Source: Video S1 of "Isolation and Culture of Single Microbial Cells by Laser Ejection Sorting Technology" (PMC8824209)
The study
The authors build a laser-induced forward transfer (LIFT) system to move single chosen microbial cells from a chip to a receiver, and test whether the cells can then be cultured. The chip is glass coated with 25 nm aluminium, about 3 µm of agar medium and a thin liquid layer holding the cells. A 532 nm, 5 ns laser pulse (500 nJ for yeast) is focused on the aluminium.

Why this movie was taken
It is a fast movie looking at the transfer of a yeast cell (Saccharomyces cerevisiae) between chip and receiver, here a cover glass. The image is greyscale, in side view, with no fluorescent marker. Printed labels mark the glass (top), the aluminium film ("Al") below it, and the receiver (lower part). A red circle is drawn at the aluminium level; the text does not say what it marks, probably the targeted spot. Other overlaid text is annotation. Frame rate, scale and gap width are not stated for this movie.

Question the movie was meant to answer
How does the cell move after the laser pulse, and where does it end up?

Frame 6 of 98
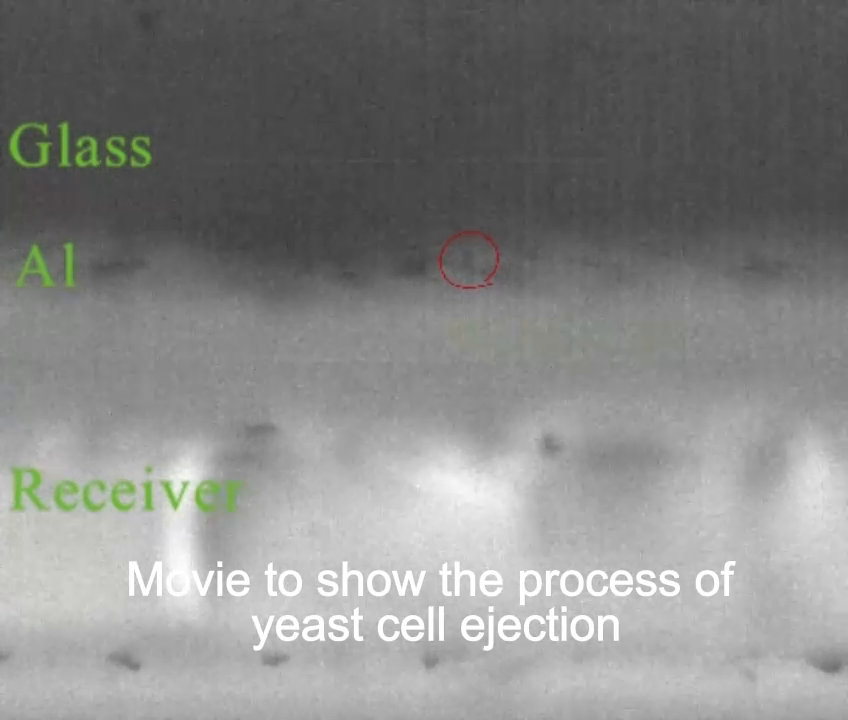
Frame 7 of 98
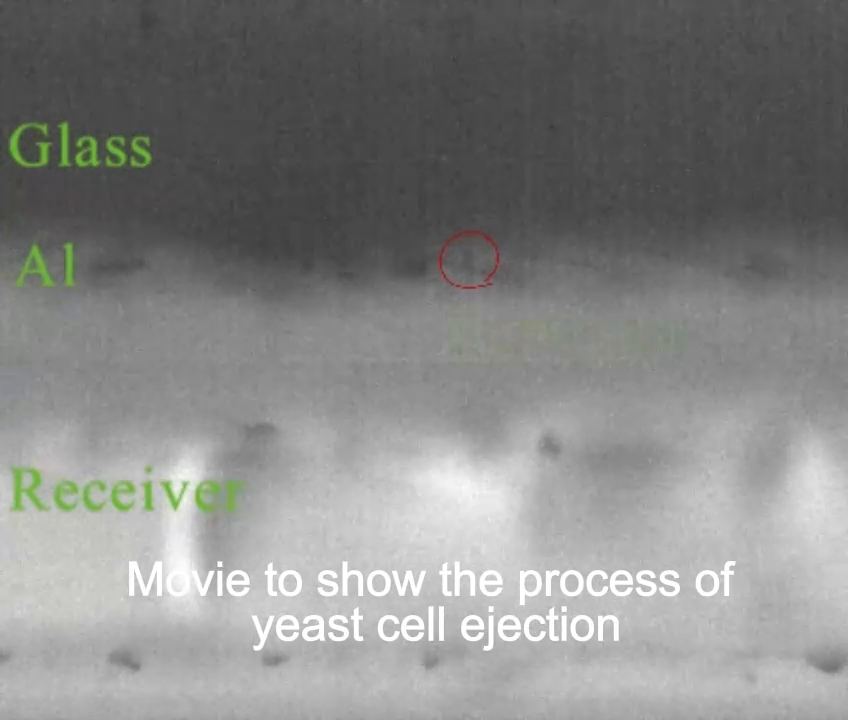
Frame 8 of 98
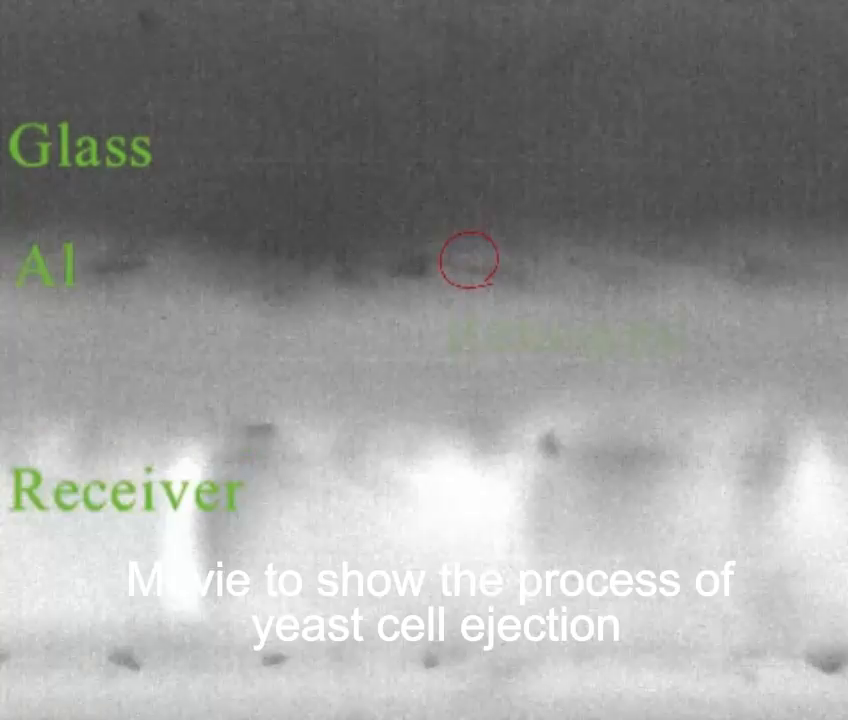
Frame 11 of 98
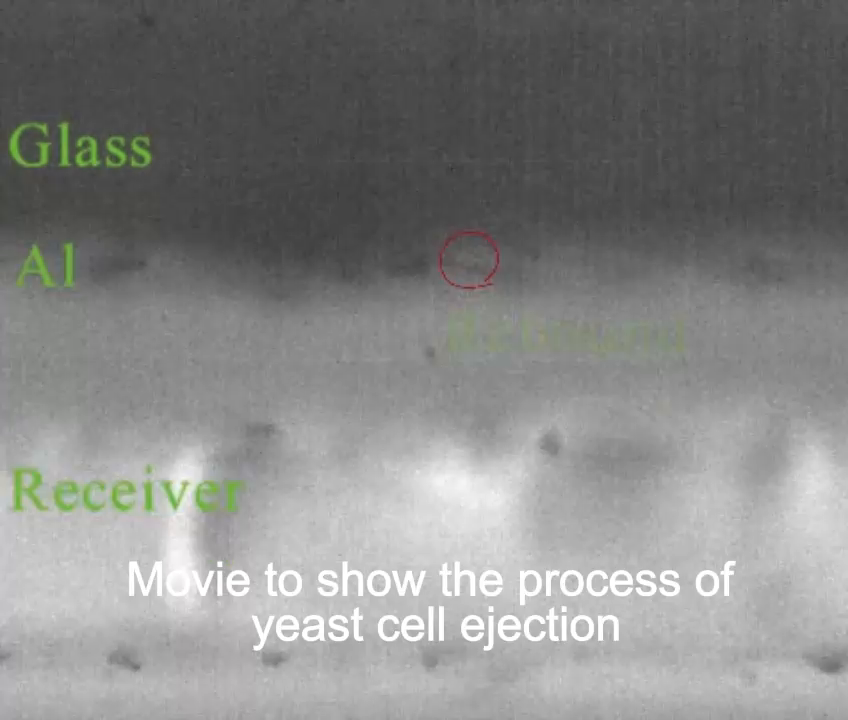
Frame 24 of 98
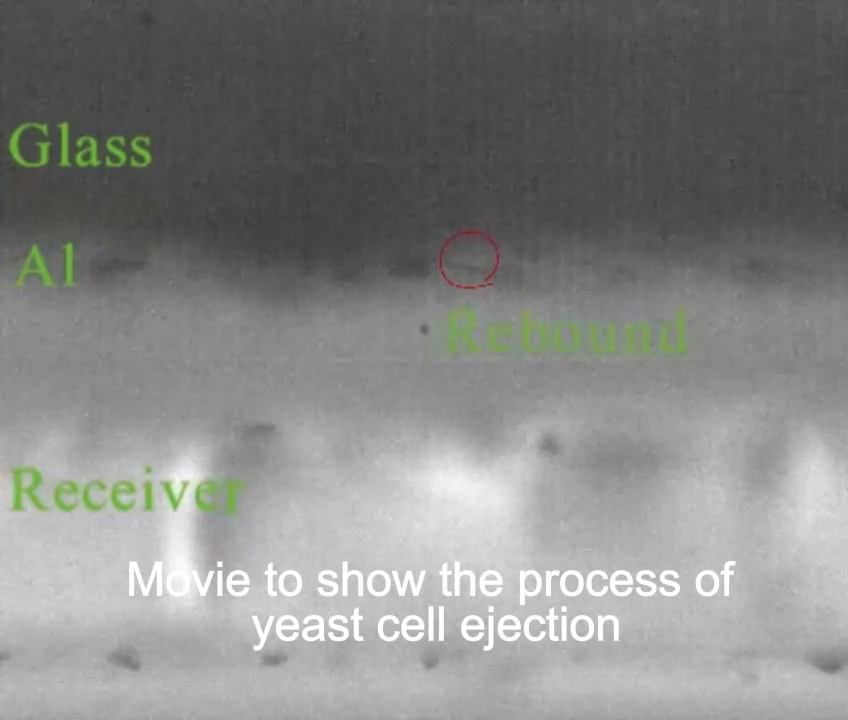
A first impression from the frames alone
A wet cell should have stuck: the rebound energy looks far too small to break a water bridge. Frames: the body leaves the receiver region and climbs. Inference using the earlier self-calibration (about 5 µm wide, drag time about 0.08 ms): climbing about two-thirds of the gap needs a rebound speed somewhat below 1 m/s, so the kinetic energy is of order 1e-14 J. Established physics: the surface energy of water over a cell-sized contact is of order 1e-12 J, about a hundred times more. A cell with a liquid coat that truly wetted the glass should therefore not come off, yet it came from a liquid film and had no time to dry. Possible ways out are a trapped air cushion that prevented wetting, a nearly dry cell wall making only a small elastic contact, or lift by air pushed out by the ejection. None is shown by the movie.

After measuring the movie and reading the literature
One bouncing yeast cell lacked full water contact
In one movie of one laser-launched yeast cell, the cell rises from the direction of the glass with about 2e-14 joules; its estimated impact energy was probably too small to break a cell-sized water contact, so it may have hit almost dry, although neither the contact nor the wetness was seen.

Does a yeast cell thrown from a wet chip bounce as a wet or a dry thing? First, what cannot be tested: no frame shows the descent or the contact, and neither wetness, glass wettability nor scale is recorded. Everything below rests on one body in one movie; the only other cell filmed stays where it lands.

Seen: a dark body in the target circle disappears between frames 7 and 8, and a body rises through the gap from frame 10, slowing to a near stop. The lowest fix is some 14-35 µm above the plausible surface, and the panel of Fig. S9 captioned 'hit the receiver' also shows it in the gap. A rebound is the authors' reading and the likeliest one.

The figure prints 11,010 frames per second. The vertical drag time, 88-96 µs, means a body of about 5.1-5.6 µm, a bare yeast cell. The sideways fit is looser (72-109 µs). Its later fall gives about 0.71 µm per pixel, but the fall is uneven and the body drifts sideways, so I allow 30% error. Rebound energy is then about 1-3e-14 J, at the extremes 0.6-5.3e-14 J, as the first reader estimated.

His inference needs repair. Energy after the bounce is what remains once adhesion is paid; the limit is impact energy. Launch timing gives at most 0.06-0.15e-12 J for a surface at y 410-425, against about 1.6e-12 J for a full cell-sized water contact. The shortfall is 12-30 fold, 4-fold at y 440, and positive in 24 of 24 scale, drag and surface settings up to y 440 (2.6 to 158 fold). It vanishes at y 460, and can vanish if camera frames were dropped, which the body's image size makes unlikely. A film of tens of nanometres is never excluded.

So a full wet contact is improbable, not disproved. Why is untested. 'No time to dry' is weak: the paper says the layer dries on the chip in about 30 minutes and studied yeast dried for 10-50 minutes (Fig. S11). Drying before launch is the simplest cause; an air film, repellent glass or air lift remain open.

The rebound is in the source paper; the energy argument was not found there. The nearest paper opened, PMC12435232, already uses this balance and says droplets on wetting surfaces always stick; PMC3584084 covers bounce of biological particles. What is left as new is one application to one cell.

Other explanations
Probabilities overlap in part.
1. Air film under a wet cell (0.13). For: Weber number 0.04-0.64. Against: PMC12435232 found the air cushion always unstable, in larger drops. Untested here.
2. Water-repellent or dirty glass (0.10). Wettability is not stated. In PMC12435232 water drops below 25 µm at 110 degrees, or 10 µm at 120 degrees, do not bounce, so a 5 µm drop would need stronger repellency.
3. Lift by displaced air, or turning without contact (0.10, raised). For: contact unseen, and the uneven fall and sideways drift show some air motion. Against: that drift is about 0.1-0.2 mm/s, far below 0.5 m/s, and the rise stops in one particle drag time.
4. A second particle knocked off the receiver (0.05). No lost or new receiver spot; identity was not followed across the gap.
5. Lower surface, faster impact or dropped frames, making energy sufficient (0.15, raised). Checks.
6. Artefact: rejected. The brightening of frames 8-10 is image-wide (about 10-14%); the body has z -10 to -17 from frame 11 on.

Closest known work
Nearest opened: PMC12435232. Says droplets on wetting surfaces always stick, and balances impact energy against adhesion and dissipation, with a lower size limit for bouncing. Same reasoning; its drops are tens of µm on hydrophobic surfaces, no cells. Left as new: only the application to one microbial cell in laser transfer.
PMC8824209 (opened, source): reports the rebound, without energy or wetting analysis.
PMC3584084 (opened): biological particles bounce in impactors at 1.1-24 m/s, more on dried agar, less with mineral oil; bulk counts, no trajectories.
Abstracts only: PMC5741575 and PMC10978963 (sticking-bouncing threshold of grains); PMC5640668 (hydrogel drops bouncing on a heated plate); PMC8617988 (cell-laden laser-transfer droplets, no rebound mentioned).

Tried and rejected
Descending body in frame 8: spot z -3.9 and streak z -4.3, against up to -4.3 and -3.8 in pre-launch frames; not detectable. Receiver surface from brightness gradient: scattered y 393-468. Flight speed in S2: too few distinct images. Steady settling as a clean scale: failed, the fall rate changes by thirds. Drag time from x does not agree well with y (72-109 against 88-96 µs). Searches for single-cell rebound in laser transfer, wet-particle restitution and spore impact: no direct match.

